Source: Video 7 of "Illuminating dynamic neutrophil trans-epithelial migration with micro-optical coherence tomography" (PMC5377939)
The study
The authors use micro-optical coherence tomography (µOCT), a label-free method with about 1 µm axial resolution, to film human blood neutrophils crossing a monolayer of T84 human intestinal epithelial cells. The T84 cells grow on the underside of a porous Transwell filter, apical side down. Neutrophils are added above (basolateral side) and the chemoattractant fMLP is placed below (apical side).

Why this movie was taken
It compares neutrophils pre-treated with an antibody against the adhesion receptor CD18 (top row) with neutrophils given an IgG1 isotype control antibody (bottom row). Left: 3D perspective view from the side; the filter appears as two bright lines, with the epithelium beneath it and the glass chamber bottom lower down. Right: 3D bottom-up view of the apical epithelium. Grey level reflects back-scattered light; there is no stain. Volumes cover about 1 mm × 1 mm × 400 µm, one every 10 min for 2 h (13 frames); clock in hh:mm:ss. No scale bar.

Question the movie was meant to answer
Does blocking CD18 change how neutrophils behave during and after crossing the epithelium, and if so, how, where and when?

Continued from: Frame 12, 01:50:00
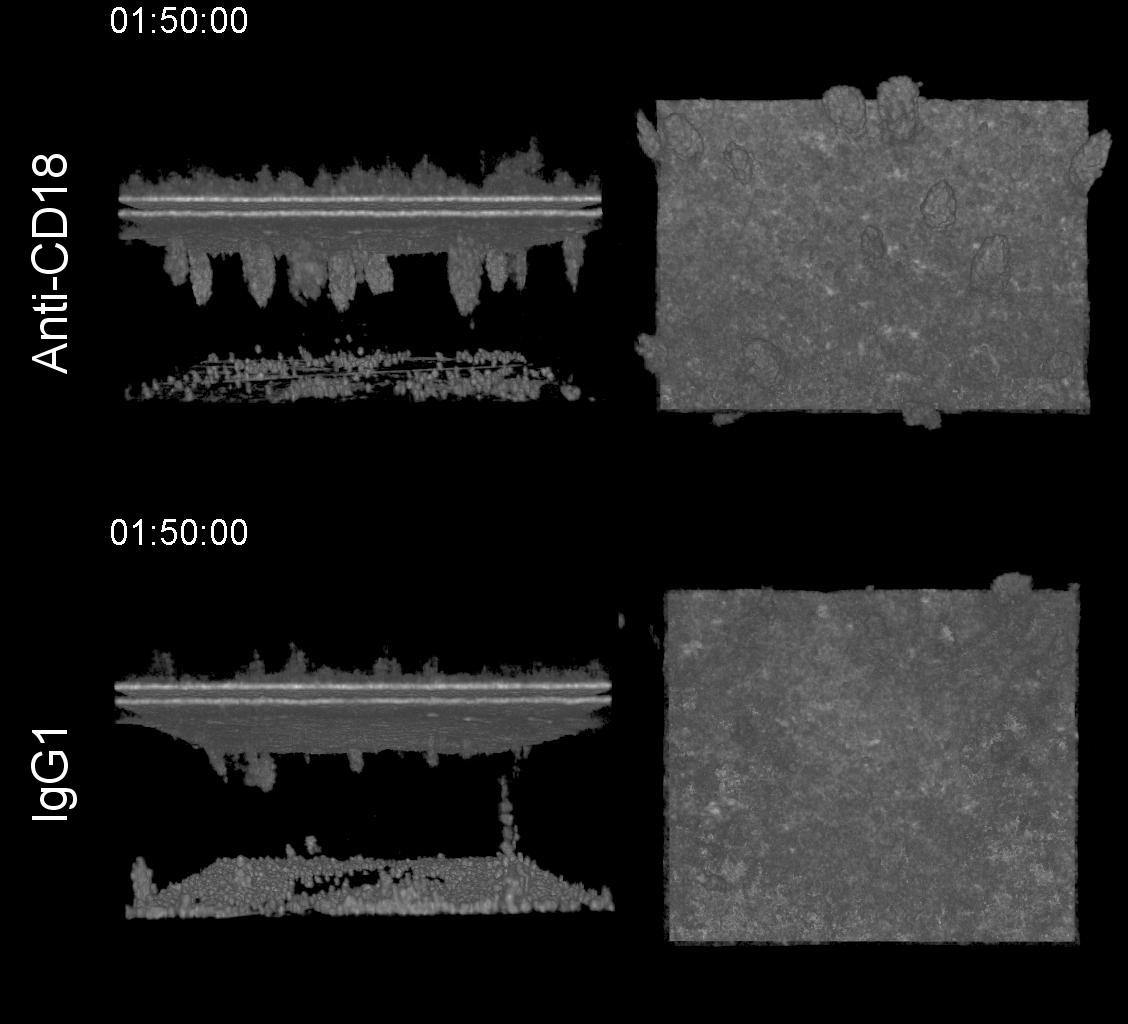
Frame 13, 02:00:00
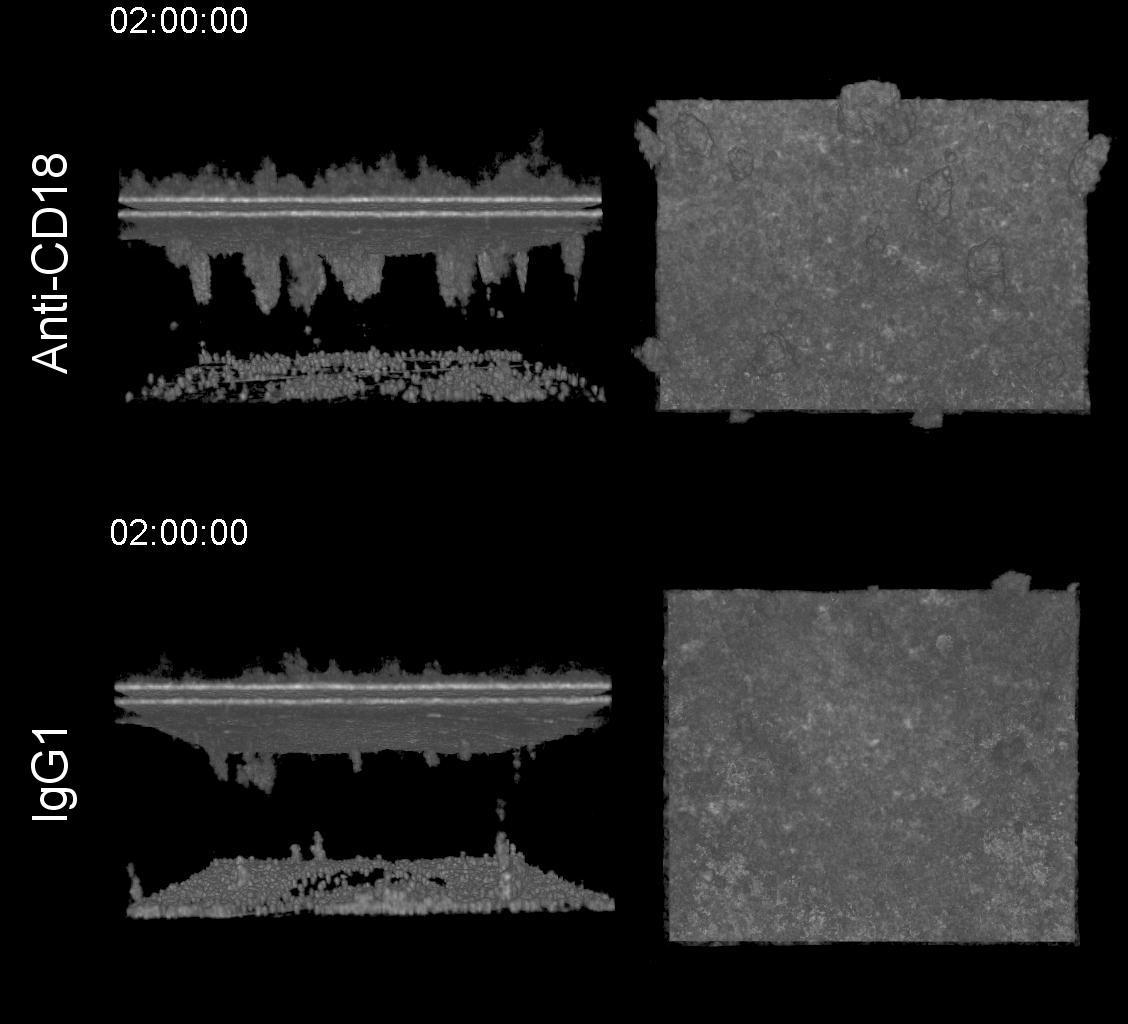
CD18-blocked neutrophils are now shedding from several clusters at once, yet most of their apical clusters still hold. Two neighbouring clusters fuse into one broad mass, while a large one nearby loses its tapered tip and becomes ragged. Single cells hang beneath several clusters, and the floor fills further without matching the control carpet. Loss from cluster tips suggests that cell-to-cell cohesion can fail as well as apical anchorage. The fused mass stays attached, so size alone does not set release; a wider base may share the load.

The control keeps few apical clusters, and its basolateral layer is down to about half its 20-minute extent. Since cells remain above but hardly collect below, crossing has probably slowed, perhaps because the fMLP gradient has weakened or the remaining cells respond poorly. Its column has broken, leaving a stump on the floor and fragments above, so cohesion held it only temporarily.

Over two hours, CD18 blockade slows apical accumulation and, more strikingly, delays and reduces detachment, leaving many cells on both epithelial faces. Slower entry probably contributes. It does not easily explain why blocked clusters hang on at lengths from which control clusters were already shedding, so greater retention or a CD18-dependent release step remains likely, though unproven.

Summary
T84 cells form a sealed sheet between neutrophils and fMLP. In such models, neutrophils follow fMLP through the filter and between epithelial cells, using CD18 integrins for basolateral adhesion. Here, both populations began basolateral (00:00), gathered into mounds by 00:10, and by 00:20 were breaking through at discrete sites. Later arrivals enlarged these sites into compact apical clusters, which were more numerous and mostly wider in the IgG1 control at 00:40.

Control neutrophils trickled to the chamber floor from 00:40–00:50, showered at 01:00 and shed en masse at 01:10. By 01:20–01:30 whole clumps were sinking, most clusters were reduced to stubs and a nearly continuous carpet covered the floor. The control basolateral layer fell to about half its 00:20 extent by 02:00. Anti-CD18 clusters kept growing, released scattered cells from 01:20, lost one whole mass around 01:40–01:50, and were still mostly attached at 02:00, with no net loss from the basolateral layer. Gravity probably carried released cells down once apical anchorage or cell-cell cohesion failed.

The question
Partly. Blocking CD18 clearly goes with different behaviour in these two wells: apical accumulation is slower (00:20, 00:40), and detachment to the floor starts about 40 minutes later and then builds more gradually (compare both rows at 01:10 and 01:30). At 02:00 blocked cells remain on both epithelial faces, while most control cells that crossed lie on the floor. Blockade abolishes neither crossing, apical clustering nor release.

Slower entry is part of the answer but probably not all. At 01:20–01:30 blocked clusters hung as far as control clusters did at 01:00, yet shed far fewer cells. That favours stronger retention or a missing CD18-dependent release step, but the widest control masses may have been heavier, and the movie does not show the mechanism. Individual crossings are unresolved, blockade completeness is unknown, and one well per condition gives no measure of variability. An untreated well filmed at room temperature in the same study (Supplementary Video 5) also kept most clusters for two hours, so shedding time varies between wells or conditions.

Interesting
Neutrophils reused breakthrough sites in both wells (00:20–00:40). Pioneers may loosen junctions, or some T84 junctions may be weak beforehand. Reuse is fairly certain, its cause is not. Map junction proteins and permeability before migration, then add a second, differently labelled neutrophil wave.

Some clusters give way as whole clumps, in the control at 01:20–01:30 and in the blocked well at 01:40, while a fused anti-CD18 mass holds at 02:00. Size alone therefore does not set release; attachment area, adhesion ligands or fMLP loss may. Confidence is moderate. Measure cluster volume and base area, invert the chamber, maintain the gradient, or add CD18 antibody only after clusters form.

Some shed control cells formed columns that spanned the chamber, one from 01:20 until it broke by 02:00. Persistence is clear, but sticky DNA from extracellular traps is a guess; adhesion or continued supply could also explain it. Stain DNA, elastase and viability, and test DNase.

